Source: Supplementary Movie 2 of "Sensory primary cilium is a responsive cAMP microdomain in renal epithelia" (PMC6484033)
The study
The authors use cultured pig kidney epithelial cells (LL-CPK1), with or without knockdown of the vasopressin receptor V2R, and follow cAMP in the cilium and the cell body of living cells during drug treatment or fluid flow.

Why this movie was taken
It tests forskolin, a drug that activates adenylyl cyclase, the enzyme that makes cAMP. Forskolin (5 µM) is added at 50 s to a single cell, apparently a scrambled-control cell without knockdown (inferred from the text; not labelled in the frames). The cell is seen from the side, so cilium and cell body are viewed together. It expresses the cilium-targeted sensor 5HT6-mCherry-cADDis. Left panel: mCherry (red), the reference signal, not meant to change with cAMP. Middle: 1/cADDis (green), the cAMP-sensitive signal, inverted so that brighter means more cAMP. Right: mCherry/cADDis ratio, colour-coded for cAMP from low (black, blue) through green to high (yellow). Printed clock 0 to 440 s; stated capture rate 0.8 frames per second. No scale bar is visible in the supplied frames.

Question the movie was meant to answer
Does cAMP change in the cilium and in the cell body after forskolin, and if so, when and where?

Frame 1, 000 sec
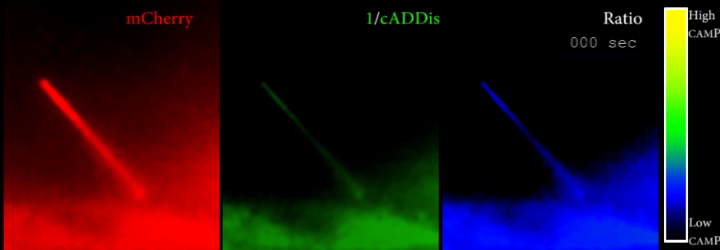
This kidney epithelial cell carries a single primary cilium, a microtubule-cored antenna that projects from its apical surface into what would be the tubule lumen. The ciliary membrane is continuous with the plasma membrane, but in other work a transition zone at the base has been shown to restrict protein exchange. cAMP in each compartment reflects adenylyl cyclases making it, phosphodiesterases destroying it, and diffusion through the base. Normally vasopressin drives the cyclases through V2R and Gs. Forskolin bypasses the receptor and activates most membrane cyclases directly, so the drug due at 50 s asks whether each compartment can raise cAMP, and whether they do so together.

For now the cell is unstimulated. The 5HT6-targeted mCherry fills the straight cilium from base to tip, and sensor is also present in the cell body, so both compartments can be read. The ratio sits near the low end of the scale in both, consistent with low resting cAMP. The cell body and ciliary base read slightly higher than the shaft, but this may partly reflect the cell's thickness and out-of-focus light rather than a real cAMP difference. Change over time within each compartment will therefore be the safer evidence.

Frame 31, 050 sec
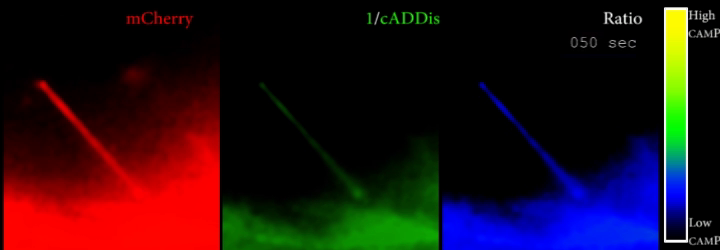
The cell holds cAMP at a low resting level in both compartments up to the moment forskolin is added, probably because phosphodiesterases keep pace with slow basal cyclase activity. The ratio in the cell body stays near the low end throughout. The ciliary ratio wavers, a little higher at 5 s and lower at 40 s, but is back near its starting level by 50 s, so I see no sustained rise or fall. A thin cilium holds few sensor molecules and drifts easily through focus, so this wavering is more likely measurement noise than cAMP pulses. It sets the size a real ciliary response must exceed.

The cell-body mCherry signal jumps by 5 s without a matching rise in ratio, so it probably reflects focus or display scaling, not new sensor or cAMP. No forskolin response is expected yet: the drug must still reach the cell, enter its membrane and activate cyclases before cAMP accumulates.

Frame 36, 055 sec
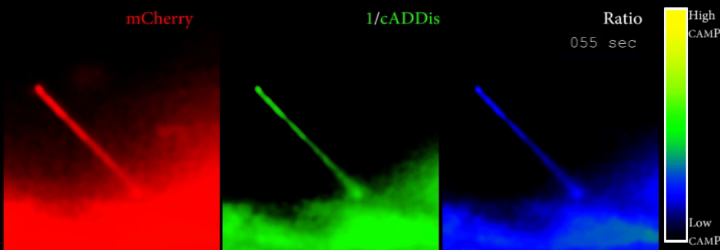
The cell shows its first change within 5 s of forskolin addition, and cilium and cell body change together. Where mCherry brightness is matched, the displayed 1/cADDis signal rises about threefold both along the ciliary shaft and in the thin cell edge beside its root. A cAMP rise of similar size in both compartments would look like this: forskolin could switch on cyclases in the cell body and the cilium, and cAMP made in one could reach the other. In mouse collecting-duct cells, forskolin raises ciliary cAMP reported by this same sensor (PMC9346484).

A drug response is not secure, however. The whole step comes in one image, and the ratio panel is recoloured at the same moment, so that a given 1/cADDis brightness now reads lower than before. Changed display contrast could therefore produce much or all of the rise. The small ratio step in deep cytoplasm does not show that the cell body leads, because mCherry there is at the top of its display range and cannot act as a reference. The cilium also shifts slightly, perhaps pushed by the added solution.

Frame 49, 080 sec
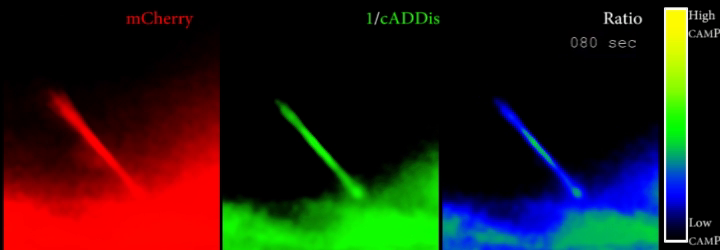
Neither compartment shows a trustworthy further rise in cAMP between 55 and 80 s. The cell-body ratio steps up by 65 s, yet 1/cADDis and mCherry there barely change. Instead, the same 1/cADDis brightness is now given a higher ratio, in cilium and cytoplasm alike, so the step reflects ratio contrast rather than faster cyclases. Deep cytoplasm is near the top of both other displays, so a small rise there could be hidden, but its ratio stays flat from 65 to 80 s.

The ciliary mid-shaft brightens by 70 to 80 s while the tip blurs and the shaft broadens, as the cilium swings. mCherry brightens along the same stretch, and at matched mCherry the 1/cADDis signal is the same as at 55 s. More sensor therefore lies in focus there; cAMP, which should even out along a cilium within seconds, need not have moved. Whatever happened at 55 s was complete at once in both compartments. That fits either a very fast balance between synthesis and phosphodiesterases or a single display change.

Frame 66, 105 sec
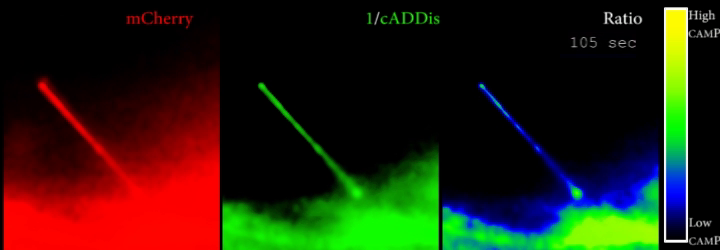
The cell body does not surge in cAMP at 105 s, although its ratio jumps to the upper part of the scale. Through 100 s the ratio is steady, and at 105 s mCherry is unchanged while 1/cADDis even dims slightly. The ratio panel now spreads the same 1/cADDis values over a wider range: bright cytoplasm and the ciliary root move up, while the dim cell edge and most of the shaft move down. No single change in synthesis, breakdown or diffusion would push bright and dim places apart in one step while leaving the underlying signals alone. From here the ratio cannot be compared with its level at rest.

The cilium shows no rise of its own. The higher-ratio stretch weakens and lies nearer the tip as the tip sharpens, and mCherry follows the same shift, so this is focus rather than cAMP moving along the shaft. The root reads above the shaft, but it is also where the cilium is broadest and overlaps the cell, so a local cAMP store is not shown.

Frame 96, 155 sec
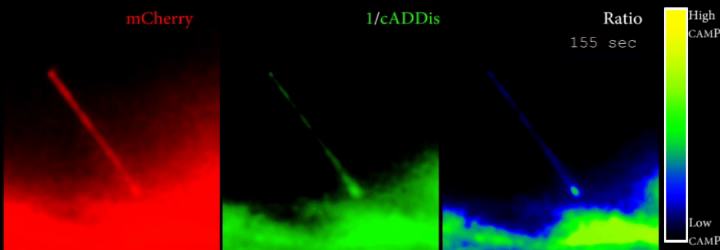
The cell body holds a steady reading from 105 to 155 s, with deep cytoplasm unchanged and the cytoplasm away from the root dimming only slightly. Steady cAMP, with synthesis and removal in balance, would look like this, but the height of the plateau comes from the earlier recolouring and says little about how much cAMP was made.

The ciliary shaft fades through the interval and by 155 s its 1/cADDis signal breaks into patches, while the root also steps down. Ciliary mCherry dims along with it, most strongly toward the tip, and at matched mCherry the 1/cADDis signal has not changed since 55 s. The cilium is therefore probably leaving focus as its tip swings, with the base nearly fixed. Phosphodiesterases emptying the cilium of cAMP would instead lower 1/cADDis at a given mCherry brightness, and that is not seen. A bright cell body beside a dim shaft is thus no evidence that the ciliary entrance holds cAMP back.

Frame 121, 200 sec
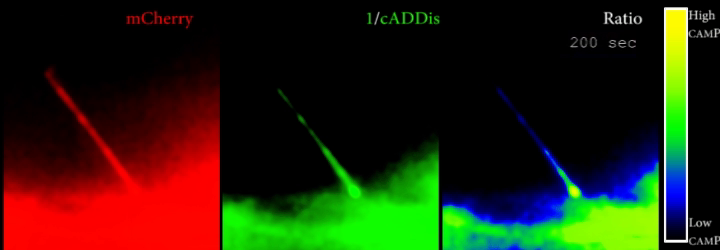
The ciliary root and lower shaft brighten at 200 s together with the cytoplasm just under the apical surface, which points to more of the cell coming into focus rather than a local cAMP rise. The root ratio, near or below mid-scale for most of the interval and briefly higher at 170 s, climbs toward the top. Lower-shaft mCherry is brighter too than it was at 180 s, and at matched mCherry the 1/cADDis signal is the same as before. The ratio contrast has not changed in this step. cAMP entering from the cell body, or cyclases near the root, remains possible only for the root itself, where mCherry merges with the saturated cell body and gives no reference.

The distal shaft does not cycle its cAMP. Its 1/cADDis signal almost vanishes at 165 s, fills the cilium at 170 s and is lost again at 185 and 190 s, while mCherry still marks the shaft, displaced and sometimes beaded. The swinging cilium has probably moved between the two exposures. When the two signals line up, as at 170 and 200 s, the shaft has its earlier relation between 1/cADDis and mCherry.

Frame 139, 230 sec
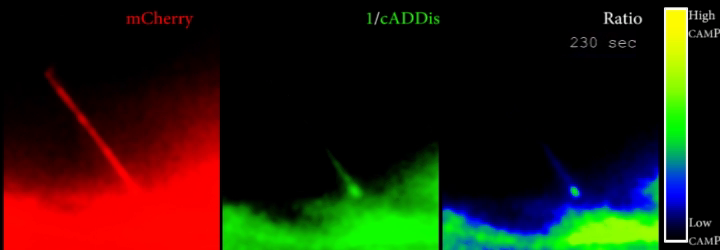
The cell does not lose cAMP at 230 s. The apparent collapse, with the root falling to mid-scale, the shaft shrinking to a stub and the high cytoplasmic region contracting, is the 190 s image shown again in both the 1/cADDis and ratio panels, beside the mCherry image from 200 s. It therefore reports nothing new about phosphodiesterases, and it does not count against the brighter root seen from 200 s.

The other reading in this interval is steadier. The cell body and root keep their higher level through 215 s in new images, while the 220 s panels repeat 205 s in 1/cADDis and ratio. The root is thus supported by three separate images rather than six. In the well-aligned image at 205 s the lower shaft is again brighter in mCherry and 1/cADDis together, so focus still explains it. The distal shaft brightens at 205 s and fades by 215 s without settling at a higher level, so no sustained distal rise in cAMP is shown.

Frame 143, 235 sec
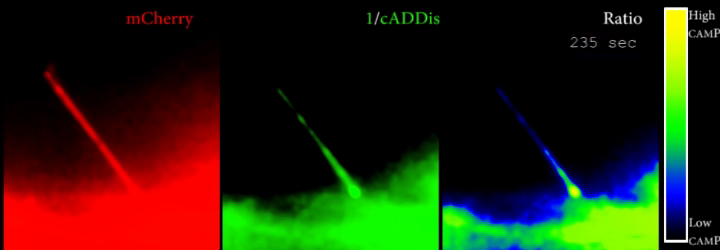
The cell body and ciliary root do not recover cAMP in these 5 s, because the 235 s panels are earlier images: 1/cADDis and ratio repeat 200 s, and mCherry repeats 205 s. The dip at 230 s and this return are therefore the same two states, 190 and 200 s, shown in the same order a second time. They say nothing about how fast cyclases could refill the cell.

What stands is the difference between those two states. The cilium looks like a short stub in one because it moved between the two exposures, and like a nearly full-length shaft in the other, with a brighter root and apical cytoplasm. The distal shaft is faint in this image, and mCherry there is weak when the properly matched image is used, so low distal signal is not evidence of low cAMP or of a gradient maintained by breakdown along the shaft.

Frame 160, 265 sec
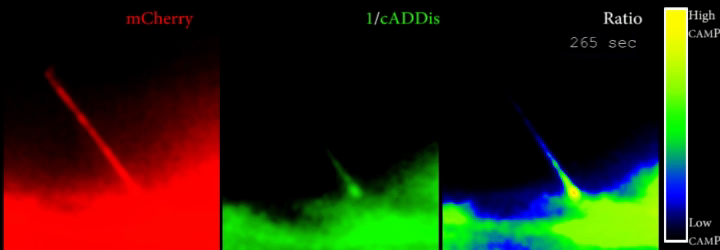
The cell body and ciliary root keep their high readings in the new images at 240, 250 and 255 s, as continued forskolin-driven synthesis would allow, although sustained focus on the same plane would do so too. The root reaches the top of the ratio scale and the lower shaft an intermediate level. Lower-shaft mCherry is at or near the top of its display range as well, and in the well-aligned image at 250 s 1/cADDis has its usual relation to mCherry. The brighter lower shaft therefore needs no extra cAMP.

At 265 s the cell appears to dim in 1/cADDis while its ratio stays high, but these readouts do not disagree about one moment. The ratio panel repeats 250 s, 1/cADDis repeats 190 s and mCherry repeats 200 s. The mismatch thus cannot support or weaken a rise at the root.

The outer cilium is poorly recorded here, because at 240 and 255 s the shaft seems to have moved between exposures and its 1/cADDis signal fades where mCherry stays strong. Distal cAMP cannot be read.

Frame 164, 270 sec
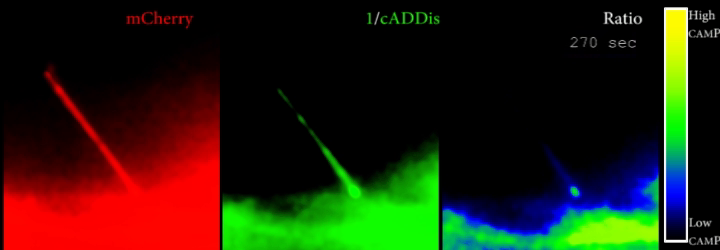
The cell does not change its cAMP between 265 and 270 s, because nothing in this image is new. The ratio panel is the 190 s image for a third time, 1/cADDis is from 200 s and mCherry from 205 s. The fall of the root to mid-scale, the faint stub of a shaft and the shrunken high region of cytoplasm are therefore not breakdown by phosphodiesterases. The brightening of 1/cADDis is not cyclase activity either.

The two cAMP panels seem to contradict each other only because they come from different moments. Within any one moment they could not disagree in this way, since since 105 s the ratio has followed 1/cADDis brightness by one fixed relation in cilium and cytoplasm. They therefore do not count as two independent readouts of cAMP, and agreement between them adds no confidence. The state of root and shaft at 270 s itself is unknown.

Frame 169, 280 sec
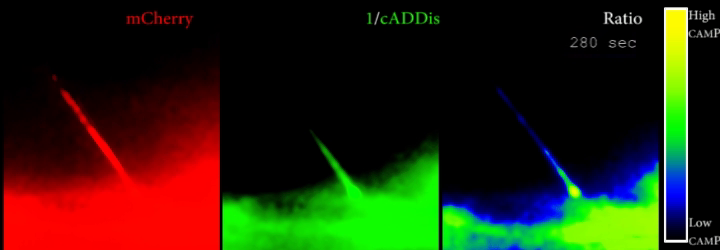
The cell body and ciliary root show no measured recovery at 280 s. The ratio panel repeats the 200 s image, while mCherry and 1/cADDis both repeat 240 s. The return of the root to the top of the scale and of a nearly full-length shaft is therefore the same earlier view, not resynthesis of cAMP after a fall.

The ratio in this repeated view does step down from root to lower shaft to distal shaft. In the original 200 s set, mCherry declines along the shaft in the same order, so the steps follow how much sensor is in focus at each point. cAMP should even out along a cilium within seconds, and no lasting gradient needs to be assumed. The root reads higher than the cytoplasm just beneath it, so simple overlap with that cytoplasm is a weak explanation. Local cAMP production there is possible, but densely packed sensor at the root would look similar. The faint distal 1/cADDis signal comes from the other moment and cannot be compared with this ratio.

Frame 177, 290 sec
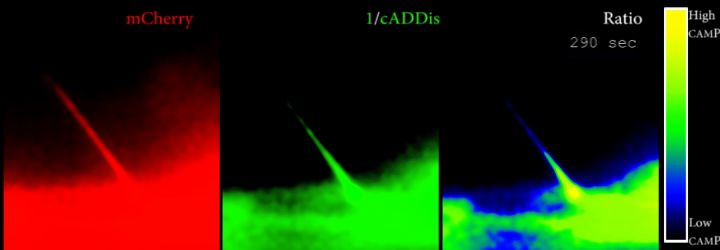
The cell presents a slightly different plane at 290 s, and its lower cilium and apical cytoplasm brighten with it. The 285 s panels are repeats of 240 and 250 s, so this new view is best compared with 250 and 255 s. The root and lower shaft widen into a funnel, the cytoplasm beneath the cilium joins the root at a high ratio, and a deep patch farther away falls. Gains near the apical surface alongside a loss deeper down suggest a focus or position change more than a new burst of cyclase activity, although uneven cAMP removal cannot be excluded.

The lower shaft climbs from an intermediate to an upper-middle ratio. Its mCherry is at the top of the display range, and where mCherry can still be read, 1/cADDis exceeds its earlier relation by only about 5%, which blurred-in cell-body light could supply. The simultaneous gain in ratio and 1/cADDis is not independent support, because the ratio follows 1/cADDis by a fixed relation. No secure rise in ciliary cAMP is shown, and the distal shaft stays too dim in mCherry to judge.

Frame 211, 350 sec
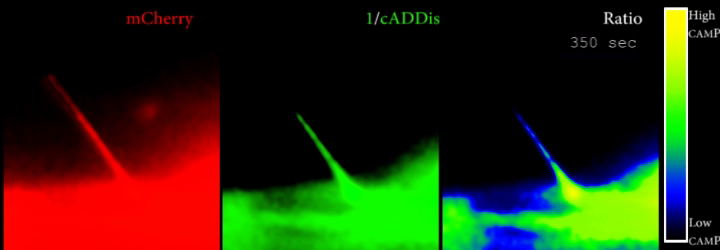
The cell body keeps an almost constant reading beneath the cilium for this minute, consistent with cAMP synthesis and removal in balance, while the deep patch away from the root dims a little further. The root stays near the top of the ratio scale. These are new images apart from 305 s, which repeats 290 s.

The lower shaft stays at its upper-middle ratio, easing slightly by 350 s. The middle shaft rises gradually to a peak at 340 s, then falls back at 350 s. Middle-shaft mCherry brightens and dims in step, and the 1/cADDis signal at matched mCherry stays within a few per cent of its level at 55 s. The cilium is thus probably coming into better focus along its length rather than filling with cAMP. The broad base persists even as the mCherry tip sharpens, so passing blur alone explains it poorly, although overlap with the apical membrane could contribute.

At 350 s mCherry appears doubled, probably from movement, and both cAMP panels stop short of the tip. mCherry is faint there too, so low distal signal is not proof of low cAMP.

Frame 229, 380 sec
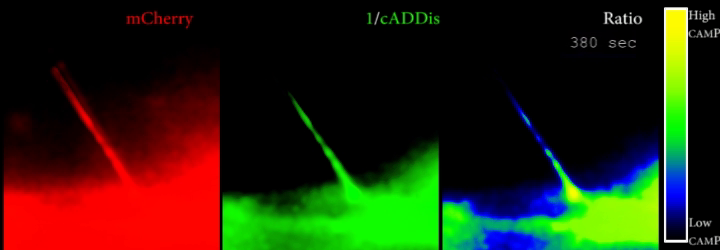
The cell body holds its reading more than five minutes after the drug, with deep cytoplasm high and the root near the top of the ratio scale, as a balance of cyclases and phosphodiesterases would allow. The high band beside the root thins at 380 s, but one image does not establish falling cAMP.

The ciliary shaft shows no cAMP response of its own. An intermediate-ratio patch appears partway along it at 360 and 365 s, the shaft is low in the image shown from 370 s, and separate patches return at 380 s. mCherry brightens and dims along the middle shaft in the same order, and 1/cADDis keeps its usual relation to mCherry throughout. The patches therefore probably mark stretches of the swinging cilium that are in better focus; cAMP would spread along the cilium too quickly to stay in isolated spots.

At 365 s the signal briefly reaches close to the mCherry-marked tip, where the ratio is low. Distal mCherry is dim as well, and 1/cADDis there is what that brightness has given since 55 s. So the tip shows no change since then, and it does not show that cAMP is kept out.

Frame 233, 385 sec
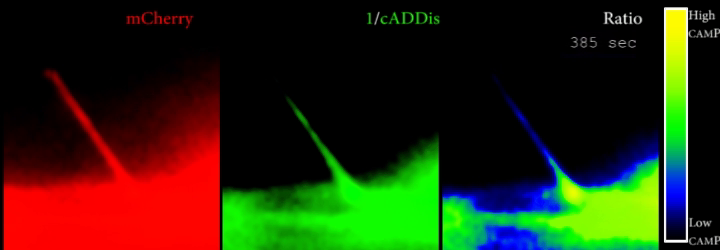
The cilium does not lose its patches within 5 s. All three panels at 385 s repeat the 370 s image, so the single smooth shaft and its continuous low ratio were already seen before the patchy 380 s view. The two views in fact support one conclusion: in each, 1/cADDis along the shaft follows mCherry closely, so the patches reflect which stretches are in focus rather than isolated pockets of cAMP.

No new information about the cell body is available at this moment either. Its high band beside the root is that of 370 s, so a recovery or loss after 380 s cannot be judged.

In this view the highest ratio forms a rounded spot below the narrow shaft, about level with the apical cytoplasm. Cyclases could be enriching cAMP around the cilium's root, rather than inside the cilium itself. Crowded sensor at the root or overlap with the apical membrane could also produce it, and mCherry is saturated there, so it offers no check.

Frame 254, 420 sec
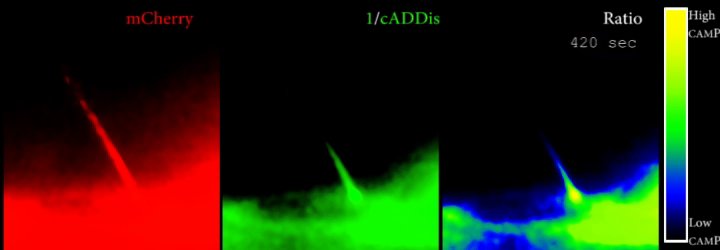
The cell body under and beside the ciliary root still reads high at 420 s, about six minutes after the drug, consistent with continued balance between synthesis and removal. The band on the other side of the root weakens and partly breaks. Local cAMP loss is possible, but the cilium moves in the same image, so a shift of focus is likelier.

The cilium swings more upright, to about 60 degrees from the cell surface, and shifts at its root. Both cAMP panels reach only the lower shaft, although broken mCherry continues well beyond. The cilium probably moved between exposures, so sudden distal cAMP loss is not shown. Only the images at 390 and 420 s are new here. The views at 400 to 415 s reuse those of 370 and 380 s, so the low shaft followed by scattered patches at 415 s is not a fresh change.

The root's high spot merges broadly with cytoplasm at 390 s and is compact within the cilium's tapered foot at 420 s. Its apparent position changes with the view, so any enrichment could lie on either side of the ciliary entrance.

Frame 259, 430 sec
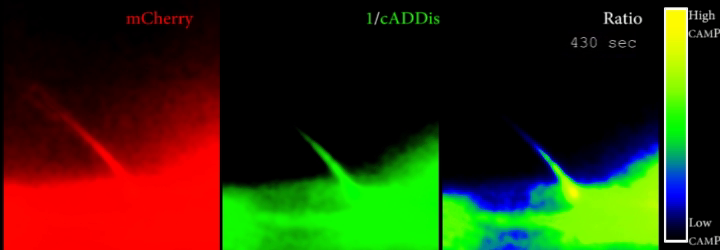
The cilium leans toward the cell surface, from about 60 degrees at 420 s to about 45 degrees at 430 s, pivoting near its root. Its mCherry tip looks split or looped, probably because it moved during capture, and the out-of-focus mCherry haze above the cell brightens. Fluid motion or a shift of the cell are the simplest causes; nothing in the movie shows what pushes it.

The cell body still reads high. The band beside the root, broken at 420 s, is continuous again, and 1/cADDis brightens across the cell body as the whole apical edge shifts, so the break was probably a focus effect rather than cAMP lost and remade.

The lower shaft's raised ratio reaches farther from the root. 1/cADDis extends too, but the ratio follows it by a fixed relation, so this is one observation rather than two. At matched mCherry the 1/cADDis signal is no higher than before, which argues against extra ciliary cAMP. The root's high spot blends into cytoplasm, so its side of the ciliary entrance remains unresolved, and the distal cilium shows no rise.

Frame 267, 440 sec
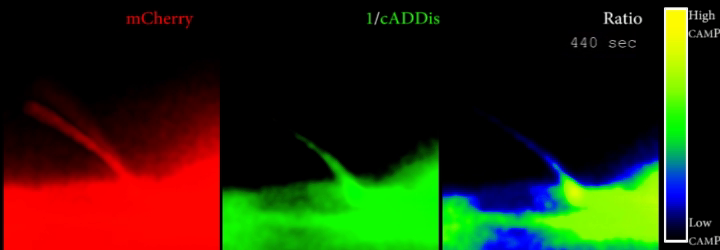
The cilium leans farther and curves toward the cell surface by 440 s, to about 35 degrees from it in this view, probably passively. Its doubled mCherry outline shows that it moved during capture. The lower shaft's high reading persists at 435 s, then falls along almost the whole shaft and 1/cADDis thins. mCherry along the middle shaft dims at the same time and 1/cADDis keeps its usual relation to it, so the bending cilium is probably leaving focus rather than breaking down cAMP.

The cell body beneath and beside the root still reads high 390 s after the drug, while the lower patch away from the root broadens, perhaps because of focus. The root's high spot again sits below the narrow shaft.

Overall, cilium and cell body share one step immediately after forskolin, and the shaft shows no secure change after it. The later climbs in the cell-body ratio at 65 and 105 s came from ratio contrast. A real and equal cAMP rise in both compartments and a display change at 55 s both remain possible; separate handling of cAMP by the cilium is not shown.

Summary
This kidney epithelial cell sets cAMP by balancing adenylyl cyclases against phosphodiesterases, with its cilium open to the cytoplasm through a base that, in other work, restricts proteins but lets cAMP diffuse (PMC10226274). Forskolin bypasses V2R and activates the cyclases directly. Until 50 s both compartments stay low, apart from ciliary wavering that follows mCherry. At 55 s, 1/cADDis steps up about threefold at matched mCherry in the shaft and the cell edge together. The climbs in ratio at 65 and 105 s leave 1/cADDis and mCherry almost unchanged and are changes of ratio contrast. From 55 to 440 s, whenever the channels line up and the cilium is nearly still, shaft 1/cADDis follows mCherry by one constant relation, to within a few per cent. The shaft's brightening, fading and patches are therefore mainly focus and movement. The root and apical cytoplasm brighten at 200 s and again at 290 s with a change of view. The drops at 230 and 270 s and the returns at 235 and 280 s reuse earlier images, as does 385 s. The cilium leans and curves after 420 s.

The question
Not securely answered. The one change tied to forskolin appears within 5 s and is of similar size in cilium and cell body, so the movie gives no evidence that one compartment leads or that the cilium fails to respond. That would fit a fast shared cAMP rise, and in collecting-duct cells forskolin does raise ciliary cAMP with this sensor (PMC9346484). However, the step is complete in one image (new ones come about every 7 s) and coincides with recolouring of the ratio. mCherry is saturated in the cell body, and the ratio follows 1/cADDis brightness rather than acting as a second readout. The study's vasopressin and V2R-knockdown forskolin recordings also jump between single images while their ratio colouring changes; the vasopressin signal starts up at 45 s, before the stated addition. The flow recording keeps essentially the same colouring throughout. The size and duration of any rise cannot be taken from these colours. One cell without a vehicle control cannot exclude an addition artefact.

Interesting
First, cilium and cell body step together at 55 s. If real, cAMP was made in both places or crossed the ciliary base within seconds. Confidence that the step is shared is high; that it is cAMP, low to moderate. Raw two-channel data at fixed contrast, a vehicle addition and a cAMP-insensitive cADDis mutant would test it.

Second, the root often reads higher than the cytoplasm beneath it (200, 240, 250 s). Cyclases may be concentrated there, on either side of the ciliary entrance, but crowded sensor or focus could look the same because mCherry is saturated. Confidence is low. Three-dimensional, unsaturated imaging with a transition-zone marker would separate these. The fall in ratio from root to tip follows mCherry and needs no cAMP gradient.

Third, the cilium leans from about 60 to 35 degrees between 420 and 440 s, pivoting near its root and curving at the end. I am confident that it moves, but not why: drift, fluid motion or a softer anchorage could each explain it. Vehicle-treated cells with a basal-body marker, and bending under calibrated flow with and without forskolin, would distinguish these.

